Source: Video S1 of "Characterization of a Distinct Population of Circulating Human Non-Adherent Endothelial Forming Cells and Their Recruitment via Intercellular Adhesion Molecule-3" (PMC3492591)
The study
The authors isolate CD133+ cells from human umbilical cord blood and culture them for 4-5 days as non-adherent "endothelial forming cells" (naEFCs). They characterise these cells and test whether the adhesion molecule ICAM-3 has a role in how they interact with endothelium.

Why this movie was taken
It is a parallel plate flow chamber assay. A confluent monolayer of human umbilical vein endothelial cells (HUVEC) lines the chamber, and naEFCs are perfused across it at 2 dynes/cm2 for 5 min. Phase contrast, 10x objective, no fluorescent marker. Conditions named in the caption: HUVEC without or with TNFα (5 ng/ml, 5 h); naEFCs pre-treated for 30 min with isotype control antibody or ICAM-3 blocking antibody. The clips appear to run one after another, each labelled below the image: the first is "HUVEC (untreated) + naEFCs", the last "HUVEC (TNF, 5h) + naEFCs (anti-ICAM-3)"; an isotype control clip is expected between them. Playback is stated as 1x; no clock or scale bar is visible in the two frames checked.

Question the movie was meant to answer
How do perfused naEFCs behave on the HUVEC monolayer under flow, and does this differ with TNFα treatment or the ICAM-3 antibody?

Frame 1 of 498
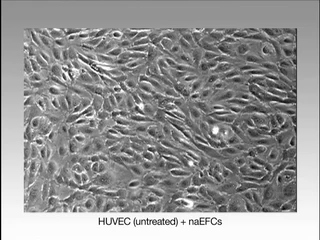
Human umbilical vein endothelial cells form the floor of this flow chamber, standing in for a vessel lining, and cord-blood naEFCs are perfused over them at 2 dynes/cm2, a venular level of shear. For a circulating cell to stop, its adhesion molecules must bind the endothelium quickly enough to resist drag. In leukocytes, selectins support tethering and rolling, then integrins binding ICAM-1 or VCAM-1 hold the cell firmly. Resting endothelium displays little of this machinery; TNFα acts through NF-κB to induce E-selectin, VCAM-1 and more ICAM-1 within hours. ICAM-3, known elsewhere as a leukocyte ligand for the integrin LFA-1, is here the candidate on the naEFC side, which the blocking antibody will test.

This first clip is the unstimulated baseline. The HUVEC are confluent and flattened, their edges closely apposed with no obvious bare gaps. Elongated cells run in local swirls rather than along one axis, as expected of a monolayer grown without sustained flow; five minutes of shear is too short to realign it. Only a few compact, phase-bright bodies stand out on the monolayer. They may be naEFCs, but rounded dividing or dying HUVEC would look similar, and one frame cannot show whether any are moving or attached.

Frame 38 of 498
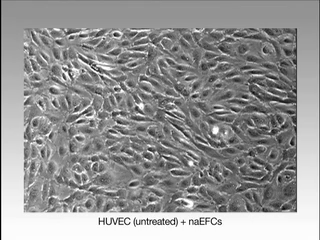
The flow is already carrying material over the untreated endothelium, and the HUVEC capture none of it. A compact phase-bright body appears over the monolayer in a single image and is gone in the next. At least three fainter bodies, each blurred into rings because it lies out of the plane of the monolayer, then cross the field in one shared direction. They cover several endothelial cell lengths between successive images, far too fast for selectin-mediated rolling, so they are being carried freely. They are probably naEFCs, though their identity is inferred. None slows or stays.

The few phase-bright bodies seen at the start hold their exact positions under this flow. That fits firmly attached cells, but equally HUVEC that rounded up within the monolayer before the clip began, so they cannot be counted as captured naEFCs. The lack of capture is what resting endothelium, with little E-selectin or VCAM-1, would be expected to give. The evidence is weak so far, because bodies travelling out of the monolayer's plane probably never touched it. The HUVEC keep their outlines and close contacts.

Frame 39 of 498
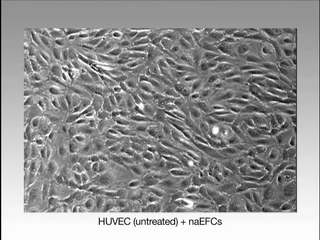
Two more bodies, probably naEFCs, are swept over the untreated endothelium within this single-frame step. Both are faint, ringed by defocus, and already well inside the field although neither was there a frame earlier. They must have covered many cell lengths between two images, as freely carried cells do and rolling cells do not. Their blur puts them out of the plane of the HUVEC, probably in the fluid above, so they may not be touching the endothelium at all.

The HUVEC and the phase-bright bodies resting among them do not visibly change. One frame is too short for endothelial cells to remodel their junctions, and a slow roller would shift little, so immobility over this step cannot by itself separate firm adhesion from rolling. What the step does show is that bodies are moving through the chamber above a monolayer that is not holding them.

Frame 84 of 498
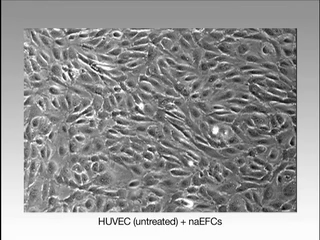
The untreated endothelium still holds no newly arrived naEFC, although the flow keeps delivering bodies across it. The two blurred bodies that had just appeared sweep on and leave the field, and about half a dozen more follow over what is probably one and a half to two seconds. All travel the same way, by about three or four endothelial cell lengths per image. If a naEFC is about 10 µm wide, that is roughly two millimetres per second, as expected of cells carried freely. None slows, rolls or settles.

The phase-bright bodies present from the start do not move at all. Leukocytes rolling on selectins typically travel a few to tens of micrometres per second, so rolling is unlikely for them. They are either firmly held or part of the monolayer, and none records a capture event during the clip.

The absence of capture fits resting endothelium displaying little E-selectin or VCAM-1. It is not proof, because the passing bodies are out of focus and probably not in contact with the HUVEC, so few real chances to bind have been seen.

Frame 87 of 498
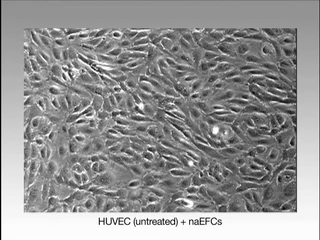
A large cluster of cells is now swept over the untreated endothelium without the HUVEC capturing it. A lobed, phase-bright clump, most likely several naEFCs stuck together, flashes into view over the monolayer near the edge of the field and is gone a frame later. A fainter, defocused body crosses elsewhere in the same image. To clear the field that quickly the clump must be moving far faster than selectin-mediated rolling, so it was probably carried freely in the medium. It leaves no cell behind, and the HUVEC and the stationary bright bodies are unchanged.

This strengthens the case for poor capture by resting endothelium, but only modestly: a clump extends into faster fluid and feels more drag than a single cell, and it may never have touched the surface. Its identity as naEFCs is inferred from its lobed, bright appearance. It shows in only one image, so its own direction cannot be read, though the fainter bodies around it all travel one way.

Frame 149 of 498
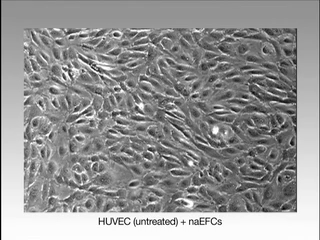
The untreated endothelium still captures nothing, while more than a dozen bodies, probably naEFCs, are carried across it in about two seconds. They pass singly, in pairs, and once as a group of four keeping formation. All move in the same direction, at about three or four endothelial cell lengths per image. None tethers, rolls or comes to rest on the HUVEC, and the phase-bright bodies present from the start stay exactly beside the same endothelial cells. Any naEFC that had bound firmly, even for a second or so, should have shown up as a new bright, round cell, so stable adhesion in this field is absent or rare.

Delivery to the field is therefore clear, but delivery to the endothelial surface is not. Every passing body is blurred into rings, out of the plane of the HUVEC, so most probably had no contact. Low E-selectin and VCAM-1 on resting endothelium remains the likely reason for the empty surface, but it needs the TNFα-treated clips for comparison. The HUVEC keep their shapes and contacts, so the monolayer itself withstands the flow.

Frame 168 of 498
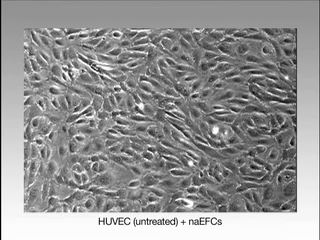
A single naEFC has probably come close to the untreated endothelium: a small, round, sharply focused bright body now lies over HUVEC about one endothelial cell's length inside the upstream edge of the field, where nothing bright was visible one frame earlier. It stands out from the traffic around it. Over the last fraction of a second several blurred bodies have again swept past, some in a tight group, all in one direction and out of the monolayer's plane. This one is in focus at the level of the HUVEC, although debris is possible. Its sudden appearance means it arrived faster than typical selectin-mediated rolling, carried by the flow or dropping into focus from above.

Whether the HUVEC have slowed or caught it cannot be told from one image. A freely carried cell should be gone within a few frames, a rolling one should creep along, and a bound one should stay put. Before it appeared, no naEFC had tethered or settled, and the older bright bodies have not moved, so capture by this resting monolayer remains undemonstrated.

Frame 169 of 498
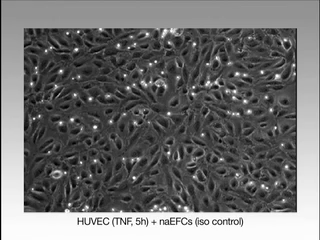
TNFα-treated endothelium appears to hold many naEFCs where resting endothelium held almost none. This is a cut to a different HUVEC culture, so no capture was seen and the cells must have accumulated earlier in the perfusion. Dozens of small, compact, phase-bright bodies, roughly a hundred, are scattered over the monolayer as singles, pairs and short rows. Their number and uniformity make naEFCs far likelier than rounded HUVEC, although the darker exposure exaggerates the contrast and one frame cannot separate rolling from firm adhesion.

Five hours of TNFα is known to raise E-selectin, VCAM-1 and ICAM-1 on HUVEC, probably supplying the missing binding sites. The isotype antibody should leave naEFC ICAM-3 free, making this the reference for the blocking clip. The HUVEC remain confluent, so exposed matrix is unlikely to explain the binding. The fate of the last body over untreated HUVEC remains unresolved.

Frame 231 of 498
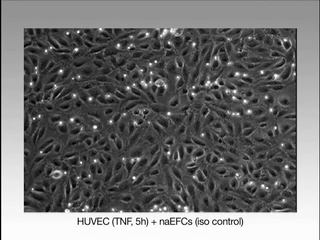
TNFα-treated endothelium is holding most of these naEFCs firmly: about nine in ten stay beside the same HUVEC for what is probably two to two and a half seconds under flow, long enough to rule out typical rolling for them. Known work on leukocytes suggests integrins binding VCAM-1 or ICAM-1, but the movie does not identify the bonds.

A minority are still moving, all in one direction, presumably downstream. A naEFC in the lower part of the field creeps steadily by nearly three of its own diameters, or roughly 10 µm per second if it is 10 µm wide. One near the centre travels almost four diameters, but unevenly: it darts most of the way in about half a second, then slows to a crawl. That fits rolling, in which bonds break at the rear as new ones form in front; human progenitor cells are known to roll on E-selectin at this same shear stress [PMC8280113]. The slowing suggests more or stronger bonds engaging, though the movie does not show them.

Near the upper edge, a third naEFC slips about one diameter and comes nearly to rest against a stationary neighbour. This is the closest the clip comes to an arrest, and the neighbour itself may be what blocks or holds it. The HUVEC stay confluent and unchanged.

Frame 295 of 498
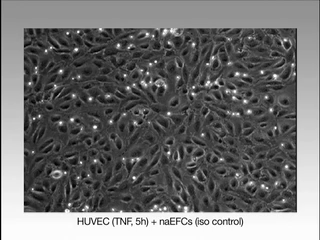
The TNFα-treated endothelium keeps most naEFCs firmly bound for roughly another two seconds, while a few continue to creep along its surface. Nearly all cells stay beside the same HUVEC, so their bonds withstand sustained drag. The roller in the lower part of the field travels about another half endothelial cell's length in the same direction. Near the upper edge, a second naEFC that had been sitting at the downstream tip of a bright cluster lets go of it and moves a similar distance the same way, without leaving the endothelium. It advances unevenly, with a quick first step, a pause and then a steadier creep, as expected when a few bonds hold and then give way. Attachment to neighbouring naEFCs was probably part of what had held it.

The central naEFC that had slowed creeps only about one more diameter, and another to its downstream-facing side of the field's upper half slips by a similar amount. The one that came up against its neighbour stays there.

Rolling and firm adhesion therefore coexist on this endothelium, probably reflecting differences in bond number or integrin activation between cells. A few faint blurs sweep past along one edge of the field in the rollers' direction, so that direction is downstream and medium is still flowing. None of this material joins the bound cells, and the HUVEC keep their contacts. With ICAM-3 presumably unblocked here, its contribution remains untested.

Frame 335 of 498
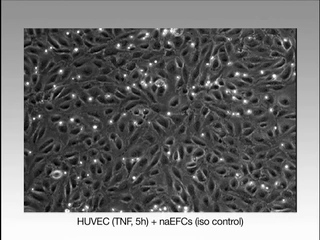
The TNFα-treated endothelium still holds nearly every naEFC firmly, while a small minority creep across it under the pull of flow. The fastest is the naEFC that left the cluster near the upper edge. In what is probably about a second and a half it runs up to a firmly bound naEFC, edges around it and speeds up beyond, about three diameters in all, or some 20 µm per second if it is 10 µm wide. A bound neighbour in its path therefore neither captures it nor stops it for long. Two naEFCs close to the downstream edge of the field move the same way by roughly their own diameter or a little less, a few micrometres per second. Such differences within one field probably reflect how many short-lived bonds each cell has, perhaps E-selectin with some integrin contacts adding a brake.

A few other naEFCs shift the same way by a fraction of their diameter while the HUVEC beneath stay put. They may be giving slightly on their bonds, so some cells counted as firmly held could be creeping very slowly.

Faint, blurred bodies again sweep past near one edge of the field. No new naEFC is captured from the fluid, and none is seen tearing loose into it.

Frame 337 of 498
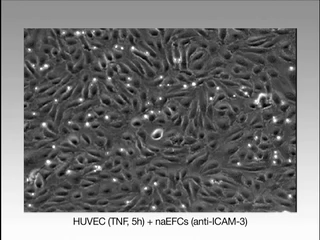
TNFα-treated endothelium still holds many naEFCs after ICAM-3 blockade, so ICAM-3 is not indispensable for their attachment. This is a cut to another confluent HUVEC culture, so no cell was seen to bind or detach. Roughly 70 to 80 small, phase-bright bodies dot the monolayer, somewhat fewer than in the isotype clip but far more than on untreated HUVEC. The much larger bright ring is more likely a rounded HUVEC.

A partial loss would fit ICAM-3 adding to other bonds, perhaps selectins and integrins binding VCAM-1 or ICAM-1. How it would help is unclear: its known partner LFA-1 is a leukocyte integrin, not normally found on HUVEC. It might instead bridge neighbouring naEFCs, or signal within the naEFC to activate integrins, as reported in lymphocytes. But one field per condition, with unknown delivery, cannot separate a modest effect from chance, and rolling cannot yet be compared.

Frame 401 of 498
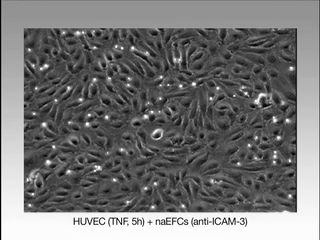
TNFα-treated endothelium continues to hold nearly all the anti-ICAM-3-treated naEFCs firmly under flow for what is probably two seconds or slightly more, so blockade has not left them merely resting or rolling there. One naEFC above the rounded HUVEC instead creeps progressively away from a stationary bright neighbour, by nearly one and a half diameters. That is about 6 µm per second, assuming a cell about 10 µm wide, and slower than the most mobile cells in the isotype clip.

Both slow rolling and firm attachment can therefore occur with the blocking antibody present. The remaining bonds probably include E-selectin for rolling and integrins binding VCAM-1 or ICAM-1 for firm adhesion, although incomplete blockade is possible. A short row of three naEFCs may also yield very slightly the same way, near the limit of resolution.

More cells are arriving meanwhile. Several narrow streaks, each about as wide as a naEFC and drawn out by its speed, shoot across the field in the direction the roller creeps. They are most likely single naEFCs carried freely near the endothelium, and none slows or stays. Being delivered is therefore not enough for capture within a couple of seconds, even on TNFα-treated HUVEC, but this cannot be laid to ICAM-3 blockade without matched passages in the isotype clip. One clear roller is too few to compare rolling between antibodies.

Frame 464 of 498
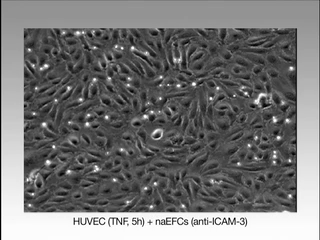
TNFα-treated endothelium still holds nearly all the anti-ICAM-3-treated naEFCs firmly for what is probably another two seconds. The roller above the rounded HUVEC keeps creeping away from its stationary neighbour, but covers only about two thirds of its diameter, roughly half its earlier pace. The movement is gradual, without a visible jump, suggesting many bonds breaking and reforming in turn. It may be slowing as integrin bonds add to E-selectin, but it has not stopped, so this is not an arrest.

A second naEFC near the lower edge shifts the same way by nearly half its diameter, and one cell in a small cluster yields by a little more. The shared direction points to drag from the flow rather than active crawling, which is usually much slower.

A few more naEFC-wide streaks shoot through in that same direction, so cells are still being delivered, yet none slows or joins those on the surface. No bound naEFC is seen tearing loose. ICAM-3 blockade therefore permits sustained adhesion in the cells already bound. Any effect on initial capture stays untested, because free passage has no matched count with the isotype antibody.

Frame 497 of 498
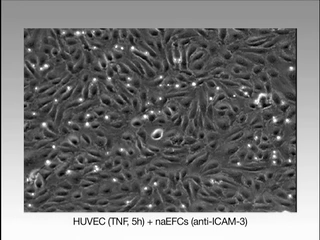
TNFα-treated endothelium still holds nearly all the anti-ICAM-3-treated naEFCs firmly as the recording ends, while the same few continue to yield to the flow. Over what is probably about a second, the roller above the rounded HUVEC creeps roughly a third of its diameter farther from its stationary neighbour. That pace is about the same as in the previous interval, so my suggestion that integrin bonds were progressively slowing it gains no support. The naEFC near the lower edge moves the same way by a similar amount, now looking like a slow roller too, probably because its bonds release and reform at a changing rate.

Two more naEFC-wide streaks cross the field, but no naEFC is captured or torn loose, and the HUVEC stay confluent. Across the clips, TNFα has the clear effect on the number of naEFCs held. ICAM-3 blockade leaves slow rolling and firm adhesion intact in many cells; its modestly lower count might reflect reduced capture, but needs replicate fields to establish.

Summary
An endothelium captures circulating cells only if adhesive bonds form quickly enough to resist drag. Resting HUVEC (frames 1-168, probably about six seconds) captured no naEFC, although some thirty blurred bodies, probably naEFCs out of the monolayer's plane, swept over them in one direction at roughly two millimetres per second. A bright clump flashed past at frame 86, and a small focused body over the HUVEC at frame 168 had an unknown fate.

TNFα-treated HUVEC with isotype-treated naEFCs (frames 169-336) already held roughly 100 compact, phase-bright bodies, about nine in ten stationary under flow. The rest crept or rolled downstream, the fastest briefly at tens of micrometres per second; three travelled more than five of their own diameters. One left a cluster and rolled past a bound cell; another slipped one diameter and stopped against a neighbour. From other work, TNFα induces E-selectin, VCAM-1 and ICAM-1, which probably support slow rolling and firm adhesion here.

After ICAM-3 blockade (frames 337-497), roughly 70-80 naEFCs were held. Most stayed put, while one crept two to three diameters and a few yielded slightly. Cell-wide streaks of freely carried naEFCs kept crossing this field, and none was caught. No clip shows capture from the fluid or loss into it, and the HUVEC remained confluent, so the cells were bound before each TNFα clip began.

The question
The movie answers the question partly. TNFα-treated HUVEC hold many naEFCs (frames 169 and 337), whereas untreated HUVEC hold almost none (frames 1-168) even though bodies are passing over them. That contrast is clear, although each condition has one field, and how many cells actually touched each monolayer is unknown.

The ICAM-3 effect is unresolved. The count is somewhat lower with the blocking antibody, consistent with ICAM-3 contributing to adhesion, but field-to-field variation could explain it. Blockade did not abolish firm adhesion or slow rolling (frames 337-497). Fewer cells rolled, and less far, than in the isotype clip, but they are too few to compare. Because no capture from the fluid is visible, and passing cells are not seen equally well in each clip, the movie cannot show whether ICAM-3 acts in initial attachment.

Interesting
Bound naEFCs often sit in pairs and short rows (frames 169, 337), but their nearest neighbours are no closer than random scatter would give. The movie therefore gives no support for attached cells capturing followers. I am fairly sure of the spacing, less so of what it excludes, since one roller did halt against a neighbour (frames 195-231). Tracking arrivals through the whole perfusion would test secondary capture.

Rollers change speed: one darted about two diameters in half a second, then crawled (frames 180-231), and another left a cluster, paused, crept and sped up again (frames 231-335). Local E-selectin density or integrin activation may differ. I am sure of the movement, not the mechanism. Blocking E-selectin, β1 or β2 integrins while tracking single cells would test it.

Held naEFCs stay compact and phase-bright, with no obvious flattening or passage beneath the HUVEC, which usually makes leukocytes phase-dark. They may need longer, or lack a chemokine cue. I am moderately sure for these few seconds, given the low magnification. Labelled naEFCs could be followed for an hour at higher magnification, with or without CXCL12.

